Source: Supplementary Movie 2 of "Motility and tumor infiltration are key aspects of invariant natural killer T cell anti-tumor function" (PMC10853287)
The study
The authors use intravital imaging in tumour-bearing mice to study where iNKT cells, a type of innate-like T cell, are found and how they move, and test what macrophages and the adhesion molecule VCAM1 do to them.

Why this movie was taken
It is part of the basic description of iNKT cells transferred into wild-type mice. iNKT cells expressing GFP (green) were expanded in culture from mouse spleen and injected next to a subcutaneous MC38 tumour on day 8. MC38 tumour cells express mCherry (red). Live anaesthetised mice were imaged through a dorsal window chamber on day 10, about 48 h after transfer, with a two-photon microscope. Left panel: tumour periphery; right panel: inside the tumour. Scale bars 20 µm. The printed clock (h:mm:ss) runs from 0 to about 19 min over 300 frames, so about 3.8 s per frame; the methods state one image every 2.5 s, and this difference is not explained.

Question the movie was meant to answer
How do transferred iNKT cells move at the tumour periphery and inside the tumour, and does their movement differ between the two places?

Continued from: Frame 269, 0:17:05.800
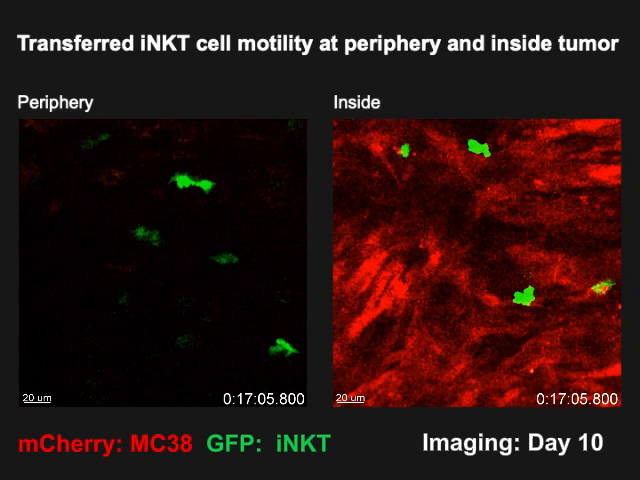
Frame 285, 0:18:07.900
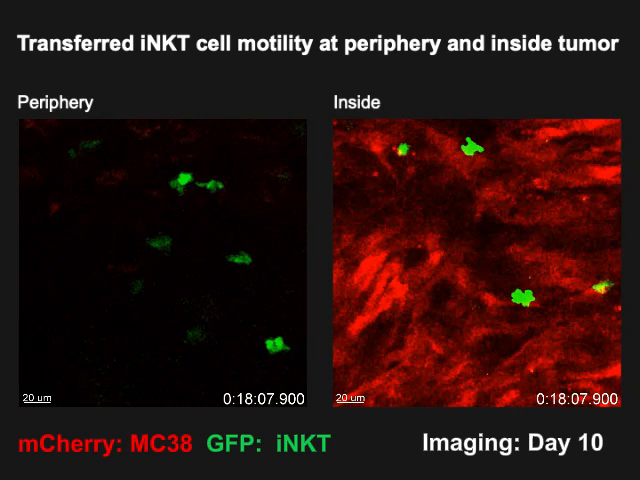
At the periphery, the joined iNKT cells let go of each other. Their shared waist thins over about 45 s until a narrow gap opens, leaving a compact mass and a neighbour that trails a thin process toward it while moving about 3-4 µm away. This shows at least two cells and further weakens fusion; the compact mass is already brighter on one side than the other, so it may still hold a second cell, perhaps the dim one that joined the pair. Adhesion released as the neighbour pulled away would fit, but so would simple overlap. Four fainter cells keep their general heading and cover about 9-14 µm in 62 s, while the newcomer still goes the opposite way, gaining about 5 µm as it draws in its arms and becomes a cleft, compact body.

Inside, the upper large cell briefly forms a broad head and a tapered tail, then sends out a new arm and ends three-pointed. It still creeps about 5-6 µm, so competing protrusions slow it without stopping it. The lower cell reworks its outline into a rosette of short lobes with about 1-2 µm of travel, and the smallest stays put. Active cortex without useful traction or stable polarity remains the likely picture here, with its cause unresolved.

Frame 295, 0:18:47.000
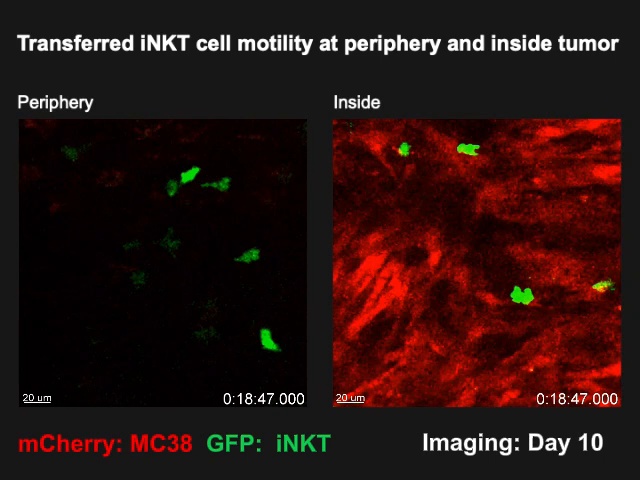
At the periphery, the newcomer iNKT cell turns its cleft body into a clear crawling form. Over about 20-30 s its lobes merge into a broad leading end with a narrow trailing foot, and it advances about 6 µm (near 9 µm/min), as expected when one actin-rich front wins and actomyosin draws in the rear. The bright part of the compact mass elongates and moves about 5 µm, leaving a dimmer GFP+ body behind it. With the former neighbour this makes three bodies, which matches the two bright cells and the dim one that converged some three minutes ago, although overlap prevents saying which is which; a shed cell part is less likely. The former neighbour moves on about 6 µm, still trailing its thin process. Fainter cells cover about 5-7 µm, while the uppermost goes the opposite way.

Inside, the upper large cell pulls its three points into a notched bar, gaining only 2-3 µm. The lower cell remakes its lobes with about 1 µm of travel and the smallest stays put, so the contrast in productive movement persists.

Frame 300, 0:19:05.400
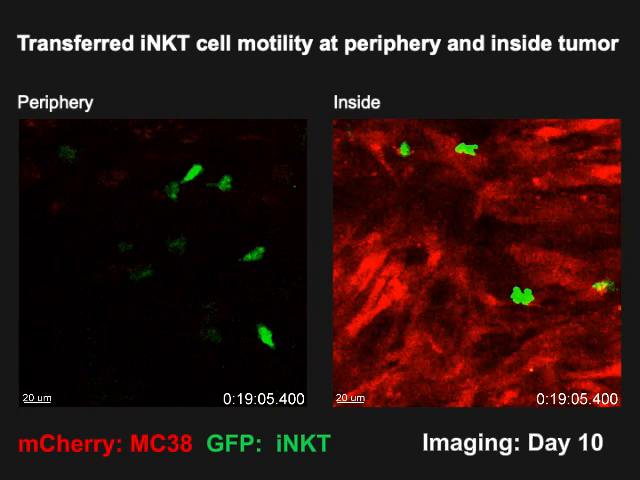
Peripheral iNKT cells are still turning polarity into travel as the movie ends. In 18 s the compact cell of the separated pair tapers into a teardrop and moves about 3 µm from the fainter GFP+ body, which stays nearly in place. This favours two cells, although the thin tail still reaches toward that body. The former neighbour draws in its long trailing process by about 4 µm as its body advances, consistent with actomyosin-driven rear retraction. Several others gain about 3-5 µm (roughly 10-15 µm/min), including the newcomer and a faint cell moving against the main heading.

Inside, the upper large cell reshapes its notched ends but shifts only about 1 µm; the lower cell deepens the cleft between its lobes in place, and the smallest stays put. Over 19 min, interior cells therefore remain active but advance less persistently, despite overlapping speeds. Macrophages and VCAM1 are not shown here, so adhesion, confinement and signal-induced slowing all remain possible causes.

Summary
INKT cells crawl by pushing out actin-rich fronts and, probably, contracting their rear by actomyosin; in inflamed lung, T cells need ROCK for fast, straight runs between confined phases (PMC5647329). In both regions their cortex stayed active throughout, but reshaping led to travel more often at the periphery. There, cells commonly covered 5-10 µm per minute in several directions, with pauses and runs up to about 18 µm per minute. This is near the 10 µm/min reported for iNKT cells crawling in liver sinusoids (PMC4438604). Two bright cells met at about 15:24, a dimmer third joined them by 16:00, and three bodies were apart again by 18:47.

Inside, large iNKT cells among stationary MC38 bands repeatedly made and lost competing protrusions, usually gaining 1-5 µm per minute. Travel was possible: a neighbour covered about 30 µm in the first 6 min, and a marginal cell shifted about 14 µm between 7:40 and 8:44. The upper large cell wandered and turned back, while the lower one almost stopped after about 14 min, across a thin mCherry+ process, yet kept remaking its lobes. The smallest stayed within about 5 µm. Confinement, adhesion and signal-induced slowing all remain possible.

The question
Partly. Transferred iNKT cells crawl in both places, but travel faster and mostly straighter at the periphery: the typical one-minute speed is about 7.5 µm/min there and 2.4 µm/min inside. The clearest comparisons are 8:44-10:04, when two peripheral neighbours covered about 19 and 11 µm in opposite directions and the two large interior cells 3-5 µm, and 13:48-18:47, when the lower interior cell reshaped in place. Peripheral tissue drifts only about 0.4 µm/min and the MC38 bands hardly at all. The same direction of difference appears in the companion movies of host iNKT cells and of a five-week tumour, each also a single pair of fields. However, the ranges overlap, there is one field per region, few interior cells are trackable, and depth movement is hidden. The clock advances in multiples of 2.3 s, so the movie probably shows about three of every five time points; if the true interval was the stated 2.5 s, all speeds here are about 8% too high, without changing the contrast. The movie does not show the cause.

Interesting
1. The lower interior cell nearly stops from about 14 min but keeps extending lobes, after its waist had come to lie across an mCherry+ process at about 10:00. Slow travel followed by local arrest could reflect antigen contact, adhesion or a physical trap. The behaviour is clear, the cause unknown. Imaging a calcium reporter, with CD1d or integrin blockade in turn, could separate these.

2. Peripheral cells often move in opposite directions, sometimes side by side (8:44-10:04, 17:06). Shared matrix or vessel tracks could guide them without setting direction. I am confident of the opposed movement, but the tracks are a guess. Second-harmonic collagen imaging, labelled vessels and track-alignment analysis would test this.

3. A cell entering at the interior margin at about 14 min crawls onto the end of an mCherry+ process and stays there from about 17:00 to the end. The process was there before and does not brighten, so tumour-cell contact or mere projection is likelier than uptake of debris; which of the two is open. Finer z-stacks and a membrane dye would show whether they touch, and a calcium reporter whether contact signals.

